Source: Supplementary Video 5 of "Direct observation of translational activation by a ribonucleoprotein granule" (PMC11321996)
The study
The authors use SunTag single-molecule imaging to watch translation of nanos mRNA in early Drosophila embryos, comparing the germplasm at the posterior pole with the rest of the cytoplasm, called soma.

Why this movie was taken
It is an example of a photo-bleaching (FRAP) experiment in the soma. Live imaging was done in unfertilized eggs, which have less cytoplasmic movement. From the text, the mRNA should be the suntag-nanos-SREmut transgene, whose 3' UTR lacks the binding sites for the repressor Smaug; the caption does not name it. Only the green channel is shown, in grey: scFv-GFP, which binds the SunTag peptide, so a bright spot marks newly made peptides on an mRNA being translated. The arrow marks the spot bleached with a 488 nm laser at 40 s. Single panel, maximum projection of 25 planes 150 nm apart, one frame every 10 s, printed clock 0 to 370 s. Field about 12.5 µm wide; scale bar 1 µm.

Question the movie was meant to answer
How does the fluorescence of a translation spot in the soma behave over time after bleaching?

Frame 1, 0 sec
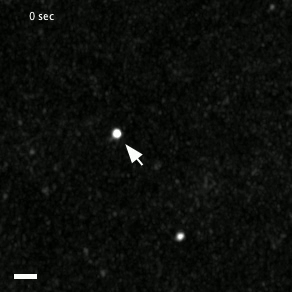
The cytoplasm here probably contains single suntag-nanos-SREmut mRNAs, each loaded with ribosomes. As a ribosome reads the SunTag sequence, the repeated peptides emerge from it and bind scFv-GFP, so a polysome gathers many GFP molecules at one point, while finished proteins diffuse away. In the soma, Smaug normally binds the nanos 3' UTR and, with its partners, represses translation and promotes mRNA decay. Without the Smaug sites, this mRNA should escape that control. The unfertilized egg is activated but has no nuclear cycles, so its cytoplasm is calmer and one mRNA can be followed.

Bleaching will darken the GFP already on the nascent chains. If ribosomes keep initiating and elongating, fresh peptides should bind unbleached scFv-GFP while ribosomes carrying dark chains finish and leave. Stalled ribosomes should give little recovery, although exchange of scFv-GFP on old peptides could also restore some signal.

Before bleaching, the arrowed mRNA carries a strong load of nascent peptide, seen as a compact, very bright spot. A dimmer spot a few micrometres away probably marks another mRNA with fewer nascent chains and can serve as an unbleached reference. The faint specks elsewhere are probably released SunTag proteins or free scFv-GFP. One frame shows accumulated peptide, not whether ribosomes are moving.

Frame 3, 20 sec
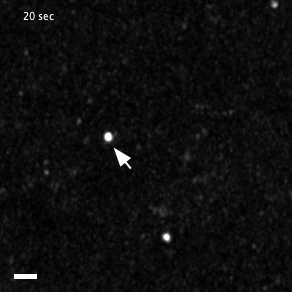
The arrowed mRNA keeps its heavy load of nascent peptide through these 20 s, still before bleaching, as expected if new chains start about as fast as finished ones leave. Stalled ribosomes would look the same, and the spot is bright enough that modest changes could be hidden by saturation.

The complex stays almost in place for the first 10 s, then shifts by roughly 0.4 µm, while the small spot at the far edge of the field moves only about 0.1 µm and in a different direction. The cytoplasm is therefore calm but still locally mobile, and the polysome is not rigidly anchored.

The neighbouring mRNA fades to a faint blur at 10 s and is a sharp, bright point again at 20 s. A polysome probably could not shed and rebuild its peptides that quickly, since elongation in cultured human cells runs at about 3 to 5 codons per second (PMC4889334). More likely it drifted briefly to the edge of the imaged depth, so it is a less reliable unbleached reference than I suggested.

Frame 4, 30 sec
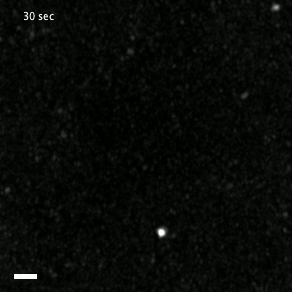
The arrowed polysome has lost all detectable scFv-GFP signal within one 10 s interval because the laser has destroyed its GFP, although the printed clock reads 30 s, one frame before the stated 40 s. The surrounding cytoplasm shows it too: the diffuse signal, probably free scFv-GFP and small released proteins, falls to about half within 2 µm of the target and by only about a quarter at the far side of the field. Drift out of the imaged depth would not carve such a graded dark zone around the spot. The loss from the polysomes is selective: the neighbouring mRNA stays bright after shifting about 0.3 µm, and the small spot at the far edge also persists. Ribosomes finishing their chains would probably dim the complex gradually, over a minute or more.

The mRNA, its ribosomes and their now-dark peptides are probably still there, so this marks loss of label rather than an end to translation. The dark zone reaches well beyond one spot, probably because bleached molecules spread while the laser was on. Unbleached scFv-GFP should diffuse in within seconds, leaving any lasting recovery to depend mainly on new SunTag peptides. None is visible yet.

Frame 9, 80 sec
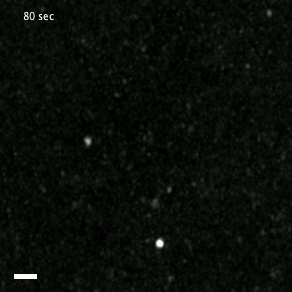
The bleached polysome is probably relabelling itself with new SunTag peptide. A barely visible trace may already be present at its place at 40 s; a faint, blurred spot is clear at 50 s, within about 0.2 µm of where the arrowed mRNA last shone, and it becomes brighter and more compact by 80 s. It then holds about a third of its displayed pre-bleach signal, still well below the neighbouring mRNA. It drifts about 0.7 µm as it recovers, but its starting place makes it very probably the arrowed mRNA.

Such early return is plausible if ribosomes were already within the SunTag sequence at bleaching: at a few amino acids per second, each could expose one or two fresh epitopes in 10 s, and many ribosomes would add up. Full recovery should take longer, as dark chains must leave and new ribosomes load. A steady rise over about 40 s fits ongoing elongation better than stalled ribosomes, but scFv-GFP exchange on old peptides could look similar.

The diffuse scFv-GFP around it refills mostly by 40 s, so the supply of fresh label returns much faster than the spot does. The unbleached neighbour stays bright apart from a brief dip at 70 s, so general brightening does not explain the rise.

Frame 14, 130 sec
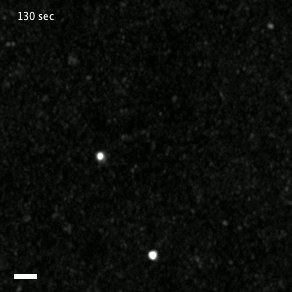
The bleached polysome keeps gaining label, most likely because its ribosomes are still elongating and newly loaded ones are adding fresh SunTag peptide. Its spot strengthens clearly by 90 s, holds at 100 s, then rises at every step to 130 s, when it shows about three quarters of its displayed pre-bleach signal. Its core is now saturated, so the true fraction is lower, perhaps nearer 60%.

About 90 s after bleaching, at a few amino acids per second, a ribosome could add several hundred residues, enough to expose much of the SunTag array. Ribosomes already past it would carry dark peptides until they finish. In cultured cells, scFv leaves SunTag only over several minutes, so exchange probably contributes less, though it is not excluded.

The spot follows a continuous path of about 0.8 µm while brightening, supporting its identity as one recovering mRNA and weakening the idea of a dim mRNA entering the imaged depth. The neighbour drifts about 0.6 µm, is saturated and has itself brightened somewhat since bleaching, so it is not a fixed yardstick for how complete the recovery is.

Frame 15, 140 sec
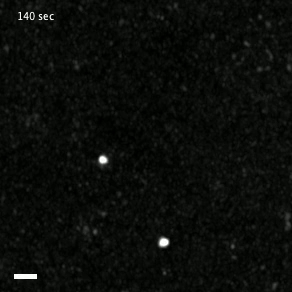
The bleached polysome keeps the label it has regained and may have added a little more, as expected if ribosomes are still feeding fresh SunTag peptide into it about 100 s after bleaching. Its spot is slightly broader and fuller than at 130 s, but the unbleached neighbour broadens too, so this small step could come from both complexes sitting better within the imaged depth and cannot be credited to translation alone. Both cores are saturated, which hides any remaining gap in nascent peptide between them.

The two mRNAs move separately: the bleached one shifts about 0.2 µm, while the neighbour travels about 0.7 µm in a different direction, bringing them closer together. That argues against drift of the whole egg and suggests local cytoplasmic motion or diffusion of each polysome. The neighbour's slightly stretched shape probably reflects movement while the planes were being collected. The small spot at the far edge fades into the background, probably by leaving the imaged depth.

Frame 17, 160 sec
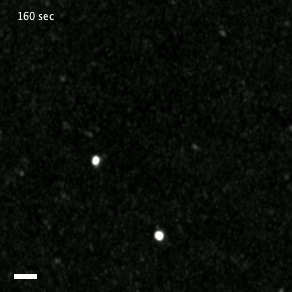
The bleached polysome holds its regained nascent peptide about 120 s after bleaching, with no clear further gain. Its spot is slightly smaller at 150 s and about as full as before at 160 s, a change no larger than flicker. It may be nearing balance, with new labelled peptide replacing completed chains. Equally, the rise may be continuing unseen, since both spots are saturated. If the SunTag array leads the protein, as the construct's name suggests, the slowest dark chains may still be finishing their nanos portion.

Both mRNAs first shift the same way, by roughly 0.2 to 0.3 µm; then the neighbour moves about 0.3 µm while the bleached one nearly stops. This suggests some shared cytoplasmic flow plus local motion, softening my earlier argument against common drift. The faint specks cannot be matched from frame to frame, consistent with small released proteins diffusing much faster than these heavy polysomes.

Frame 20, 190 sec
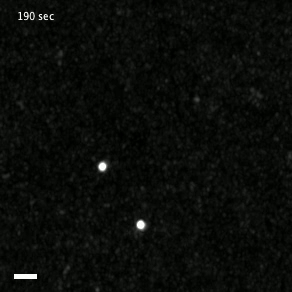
The bleached polysome is probably still being supplied by new rounds of initiation about 150 s after bleaching. Its saturated core is now about as large as it was before the laser, from 170 s onward, so it has regained roughly nine tenths or more of its starting load of nascent peptide as far as the saturated spot can tell. The two mRNAs now look nearly alike, partly because the unbleached neighbour, originally the dimmer one, has roughly doubled its displayed signal since the start. That could be more ribosomes or a better position within the imaged depth. If initiation on the bleached mRNA had stopped, its ribosomes would run off and the label should eventually fall. That could take several minutes on a coding sequence this long, so steady signal over 30 s supports continued loading without proving it.

Both mRNAs shift about 0.3 µm in roughly the same direction between 170 and 180 s, then move toward each other, by roughly 0.5 and 0.75 µm, by 190 s. Their separation falls from about 4.1 to 3.0 µm in that last step. This fits weak shared flow plus independent local motion. At 3 µm apart they remain separate polysomes, and nothing here indicates that they are joining a common granule.

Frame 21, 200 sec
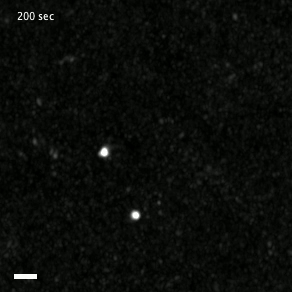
Both polysomes keep their bright load of scFv-GFP-bound nascent peptide about 160 s after bleaching, so the recovered mRNA shows no sign of running out of labelled chains. Ten seconds is short compared with the minutes ribosomes probably need to cross this coding sequence, so this fits continued initiation but adds little new proof.

The two mRNAs travel in roughly the same direction, by about 0.6 and 0.5 µm, and stay about 3 µm apart. Their approach in the previous interval has therefore not continued, which supports weak shared cytoplasmic flow and gives no sign of attraction between them.

The polysome that moved farther gains a small shoulder on one side while the other stays round. Movement while the planes were collected is the likeliest cause; a less compact polysome or a dim particle passing beside it is also possible. One frame cannot show that it is releasing protein or splitting.

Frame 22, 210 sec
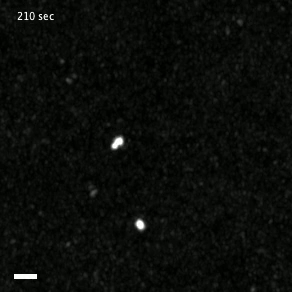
Both polysomes still carry a saturated load of nascent peptide about 170 s after bleaching, so translation shows no sign of stopping, but this short interval adds little new proof of it.

The polysome that had a shoulder now appears as two unequal lobes about 0.3 µm apart, with the smaller lobe on the side where the shoulder was. Movement during plane collection is still the likeliest cause: the complex travels about 0.7 µm roughly along the line of the lobes, and a projection would record it at more than one position. The other polysome is also slightly stretched along its own 0.45 µm path. Because the asymmetry has lasted two frames, an opened-out polysome or a second translating mRNA close by is harder to dismiss. Separation of the lobes in later frames would favour two mRNAs.

The two polysomes move at nearly right angles, and their separation grows from about 3.0 to 3.6 µm, so local motion outweighs any shared flow here.

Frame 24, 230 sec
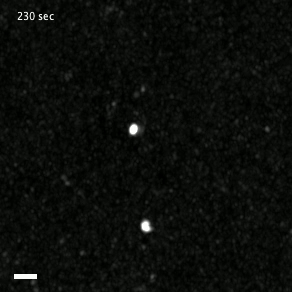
Both polysomes are probably still loading ribosomes about 190 s after bleaching, because each keeps a saturated load of scFv-GFP-bound nascent peptide with no lasting loss. Saturation still hides any gradual change.

The two-lobed polysome is a single compact spot again by 220 s, when it has moved only about 0.15 µm, and no second bright spot has separated from it. This weakens the idea of two translating mRNAs side by side and favours motion during plane collection, though a polysome that briefly opened and recompacted is not excluded. By 230 s the other polysome has a small notch and shoulder, so such shapes are not special to one mRNA.

The formerly lobed polysome then travels about 1 µm in 10 s, while the other moves only about 0.25 µm in a similar direction, widening their separation to about 4.2 µm. Such uneven steps fit weak flow plus independent diffusion and argue against a shared anchor. The dim haze beside the faster one could be a passing released protein or blur, and does not show peptide release.

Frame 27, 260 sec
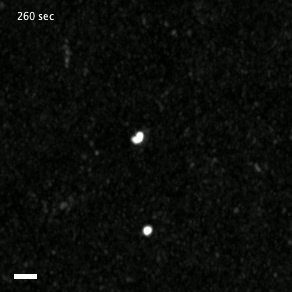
Both complexes keep a heavy load of nascent peptide about 220 s after bleaching, so translation is probably still being sustained on the recovered mRNA, though saturation hides gradual change.

The polysome that showed two lobes earlier is slightly elongated at 240 s. At 250 s it resolves into a bright round point and a smaller, blurrier one about 0.35 µm apart, and at 260 s they are merged again into a bilobed body. The lobe axis turns by roughly 45° or more and no longer follows the main direction of travel. The other polysome moves 0.25 to 0.4 µm per interval yet stays round. This recurrence revives the explanation I had played down: two translating mRNAs held close together, or one long polysome opening and folding. Rapid back-and-forth motion during plane collection could still produce it, and the short-lived gap is not evidence of splitting or peptide release.

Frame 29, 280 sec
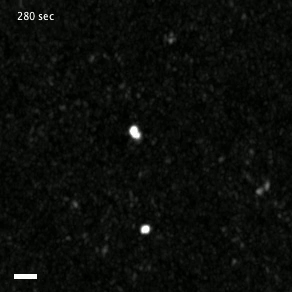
Both polysomes keep a heavy load of scFv-GFP-bound nascent peptide about 240 s after bleaching, so the recovered mRNA is probably still loading ribosomes, with saturation still hiding gradual change.

The polysome that kept forming lobes is one compact spot at 270 s and bilobed again at 280 s, its axis turned by about 70° from 260 s. At 270 s the other polysome, which had shown only a brief notch at 230 s, becomes a doublet with lobes about 0.2 µm apart, then is compact again by 280 s. Because both complexes do this, I now put less weight on a pair of mRNAs held in one spot. Rapid jiggling while the planes are collected, or flexing of a long polysome, explains both better. The doublet formed with almost no net displacement, but back-and-forth motion within one stack could do that. A faint pair of specks near the far edge may be a small released protein caught twice, or simply two proteins.

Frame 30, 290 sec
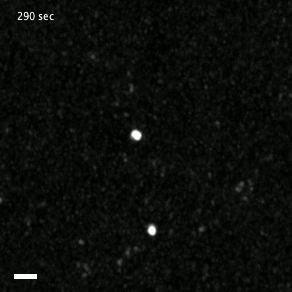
Both polysomes still carry a saturated load of scFv-GFP-bound nascent peptide about 250 s after bleaching, so the recovered mRNA shows no sign of running off its ribosomes. This is consistent with continued initiation, but one more 10 s step adds little proof.

The bilobed polysome is compact again after moving only about 0.13 µm, and no second spot has left it, so its lobes remain a passing shape. The other polysome, round at 280 s, is now slightly elongated across its 0.28 µm path. Simple smearing along the direction of travel would not give that, so back-and-forth jiggling during plane collection or flexing of a long polysome fits better. The two mRNAs stay about 4.2 µm apart.

The faint pair near the far edge is gone from its place, and a dimmer cluster of specks lies about 1 µm away. It could be the same particles moving, perhaps released proteins or a weakly translated mRNA, but I cannot match them with confidence.

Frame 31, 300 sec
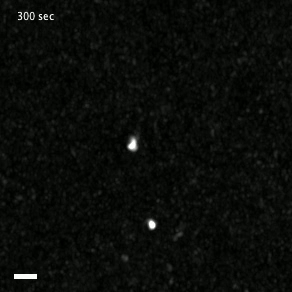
Both polysomes still hold a saturated core of nascent peptide about 260 s after bleaching, so translation on the recovered mRNA is probably continuing, though this step adds little proof.

One polysome, nearly round at 290 s, is now wedge-shaped, with a narrow, fading tail pointing back toward where it was. It has moved about 0.45 µm along that line, so here smearing while the planes were collected is the simplest reading. An extended polysome dragging part of its length would look similar, and the tail is not evidence of peptide release. Its saturated core is smaller, but spreading of the signal could account for that without loss of nascent chains.

The other polysome stays compact and moves about 0.25 µm toward it, cutting their separation from about 4.2 to 3.5 µm, which again favours local motion over shared flow. The faint cluster near the far edge has gone, and a new elongated speck near the compact polysome cannot be matched to it.

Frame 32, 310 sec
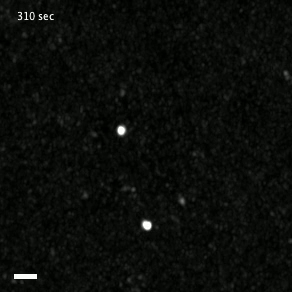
Both polysomes keep a saturated load of nascent peptide about 270 s after bleaching, consistent with continued translation on the recovered mRNA. The wedge-shaped polysome is a compact, round spot again with a full core, so its smaller core at 300 s was probably spread signal and not lost chains. Its tail has vanished without leaving a separate bright spot, which favours a brief smear or flex over a lasting extended polysome.

That polysome moves about 0.8 µm, partly undoing its previous step but also going well to one side of it, while the other shifts only about 0.2 µm and their separation returns from about 3.6 to 4.3 µm. Such a change of direction fits random local motion better than steady flow or directed transport. It stays round despite this larger step, so net travel between frames does not predict shape; motion during the stack itself may matter more.

Several faint specks appear, possibly released SunTag proteins, but none can be traced to either polysome.

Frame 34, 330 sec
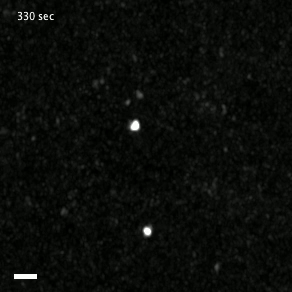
Both polysomes still hold a saturated load of nascent peptide about 290 s after bleaching, so initiation on the recovered mRNA has probably continued. With a coding sequence this long, the lack of run-off over these minutes is stronger evidence than any 10 s step. One polysome has a slightly smaller core by 330 s, but similar dips have reversed before, so I do not read it as lost chains.

The other polysome carries a dim lobe at 320 s, on the side it has just moved toward by about 0.5 µm, and is wedge-shaped at 330 s. This lobe leads, whereas the tail at 300 s trailed, which fits motion during plane collection, flexing or a passing protein better than steady dragging.

The two then step about 0.25 µm in opposite directions, widening their separation to about 4.5 µm, again suggesting independent local motion. Dim specks appear within 1 to 2 µm of the lobed polysome. They could be released SunTag proteins, but such proteins should diffuse several micrometres in 10 s, so their source is unknown.

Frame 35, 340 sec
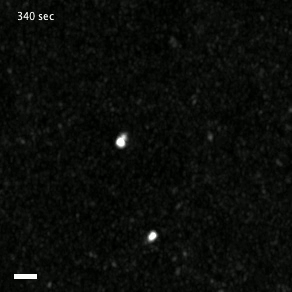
Both polysomes still carry a saturated core of nascent peptide about 300 s after bleaching, so the recovered mRNA still shows no sign of run-off, though 10 s adds little proof. The neighbour, whose core had shrunk slightly at 330 s, has a smaller saturated core again at 340 s. Part of that is spreading, because the spot is stretched, so its total signal hardly changes; a slow move toward the edge of the imaged depth is also possible, and I do not read it as lost chains.

The wedge-shaped polysome travels about 0.9 µm and now has a full core with a dimmer lobe about 0.3 µm away, roughly on the side it came from. Smearing while the planes were collected explains a trailing lobe well. A looser stretch of polysome or a passing SunTag protein is also possible, and the lobe is not evidence of peptide release. The neighbour moves only about 0.3 µm yet is elongated across its path, which fits jiggling or flexing better.

Their separation falls from about 4.6 to 4.35 µm, consistent with independent local motion. The dim specks near the lobed polysome have gone, as expected for small, fast-moving proteins.

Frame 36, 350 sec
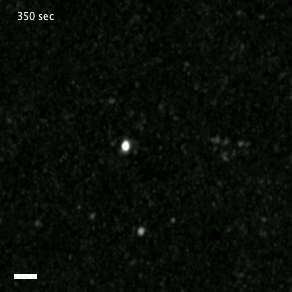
One polysome, the unbleached neighbour, abruptly loses about 60% of its displayed scFv-GFP signal, most likely because it has drifted toward the edge of the imaged depth rather than because translation stopped. It was saturated at 340 s and is now clearly below saturation, after moving about 0.5 µm sideways. Ordinary run-off of ribosomes should take minutes. Its saturated core had already been shrinking since 320 s, which a gradual move in depth could explain, but a slow loss of chains partly hidden by saturation is possible too. The spot stays fairly compact instead of blurring as it did at 10 s, so a sudden loss of nascent chains, or a dimmer particle in its place, is not excluded. Return to full brightness would favour drift.

The recovered mRNA still holds a saturated load, which argues against general bleaching. Its lobe is gone after a shift of about 0.3 µm, another passing shape. Faint specks appear about 1.4 µm from the dimmed polysome and in a loose cluster farther off; they could be SunTag proteins, but nothing links them to its loss of signal.

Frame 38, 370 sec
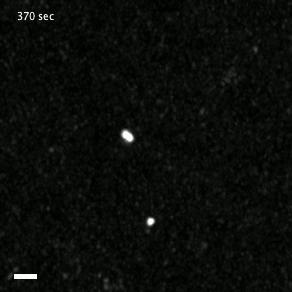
The dimmed neighbour is saturated again by 360 s and stays so at 370 s, though with only about 70 to 75% of its 340 s signal. A ribosome would add only tens of residues in 10 s, so this fast return most likely means that it drifted back into the imaged depth with most of its nascent peptides intact. The incomplete return leaves room for it to be still partly out of depth or to have lost some chains.

The recovered polysome, round at 360 s, is bilobed at 370 s mostly across its 0.6 µm path, again fitting jiggling or flexing. In that last step both mRNAs move in roughly the same direction, suggesting brief shared flow, and they stay about 3.7 to 3.9 µm apart.

Over the whole movie, the bleached mRNA in the soma regains a strong scFv-GFP signal within about 100 s, reaches roughly its pre-bleach size by about 170 to 190 s on the clock, and still has it about 330 s after bleaching. This is best explained by ongoing elongation and repeated initiation, not stalled ribosomes. Saturation hides the exact extent of recovery, and some scFv exchange remains possible.

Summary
Ribosomes translating suntag-nanos mRNA expose SunTag peptides that bind scFv-GFP, so a polysome appears as a bright point. Without Smaug sites, this mRNA should escape somatic repression. From 0 to 20 s the arrowed polysome holds a heavy nascent-peptide load. By 30 s its signal is gone while its neighbour stays bright. The diffuse signal around it also darkens, by half nearby and a quarter far away, which marks bleaching and not drift; it mostly refills by 40 s. The printed clock puts this slightly before the stated 40 s. A trace may be back at 40 s, and a faint spot is clear at 50 s at nearly the same place. It holds about a third of its displayed signal at 80 s and three quarters at 130 s, and its core matches its pre-bleach size by about 170–190 s. The likeliest cause is ribosomes adding fresh epitopes and new ribosomes loading as dark chains finish. The regained load then persists to 370 s, probably longer than one round of run-off. The two mRNAs wander independently, at least about 3 µm apart, and their shapes change briefly. The neighbour dims at 350 s and returns only partly by 360–370 s, probably by moving in depth.

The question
The translation spot disappears after bleaching and recovers strongly: half of its signal is back roughly 60–80 s after the loss at 30 s, and close to all of it by about 140–160 s after, then held until the end. This supports ongoing elongation and initiation on somatic mRNA. The movie answers clearly that fluorescence returns, but only roughly how fast and how completely. Saturation hides the plateau and makes mid-recovery fractions too high, and depth drift alters brightness. The unbleached neighbour roughly doubles between 0 and 180 s, so recovery measured against it would look much less complete. The spot's identity is well supported, since it returns about 0.2 µm from where it vanished. This is one spot, with no mRNA channel and no translation-inhibitor control to exclude scFv exchange. The companion germplasm movie shows three bleached spots returning on a similar time course, but one movie of each cannot compare the compartments.

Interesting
First, the recovered polysome repeatedly becomes elongated, wedge-shaped or bilobed (210, 240–260, 280, 300, 320–340 and 370 s), more often than its neighbour, with lobes about 0.2–0.4 µm apart and an axis that keeps turning. A long polysome may flex, or two mRNAs may travel together; motion during stack collection could mimic both. Confidence is low. Fast single-plane imaging with an mRNA label would test it.

Second, both polysomes make independent steps of up to about 1 µm per 10 s, with changes of direction. This suggests slow diffusion without a rigid anchor, perhaps limited by polysome size or crowding, plus brief shared flow. Confidence is moderate for independent motion and low for the cause. Fast 3D tracking before and after puromycin would show whether ribosome load matters.

Third, signal reappears within 10–20 s of its loss, though full recovery takes over 2 min. Many ribosomes may already have been within the SunTag array, or scFv may exchange on old peptides; a comparable HA-tag binder exchanges with a half-time of about 140 s in cultured cells (PMC6610143). I favour the former with moderate confidence. Unsaturated FRAP with cycloheximide would separate them, since exchange should persist when elongation stops.

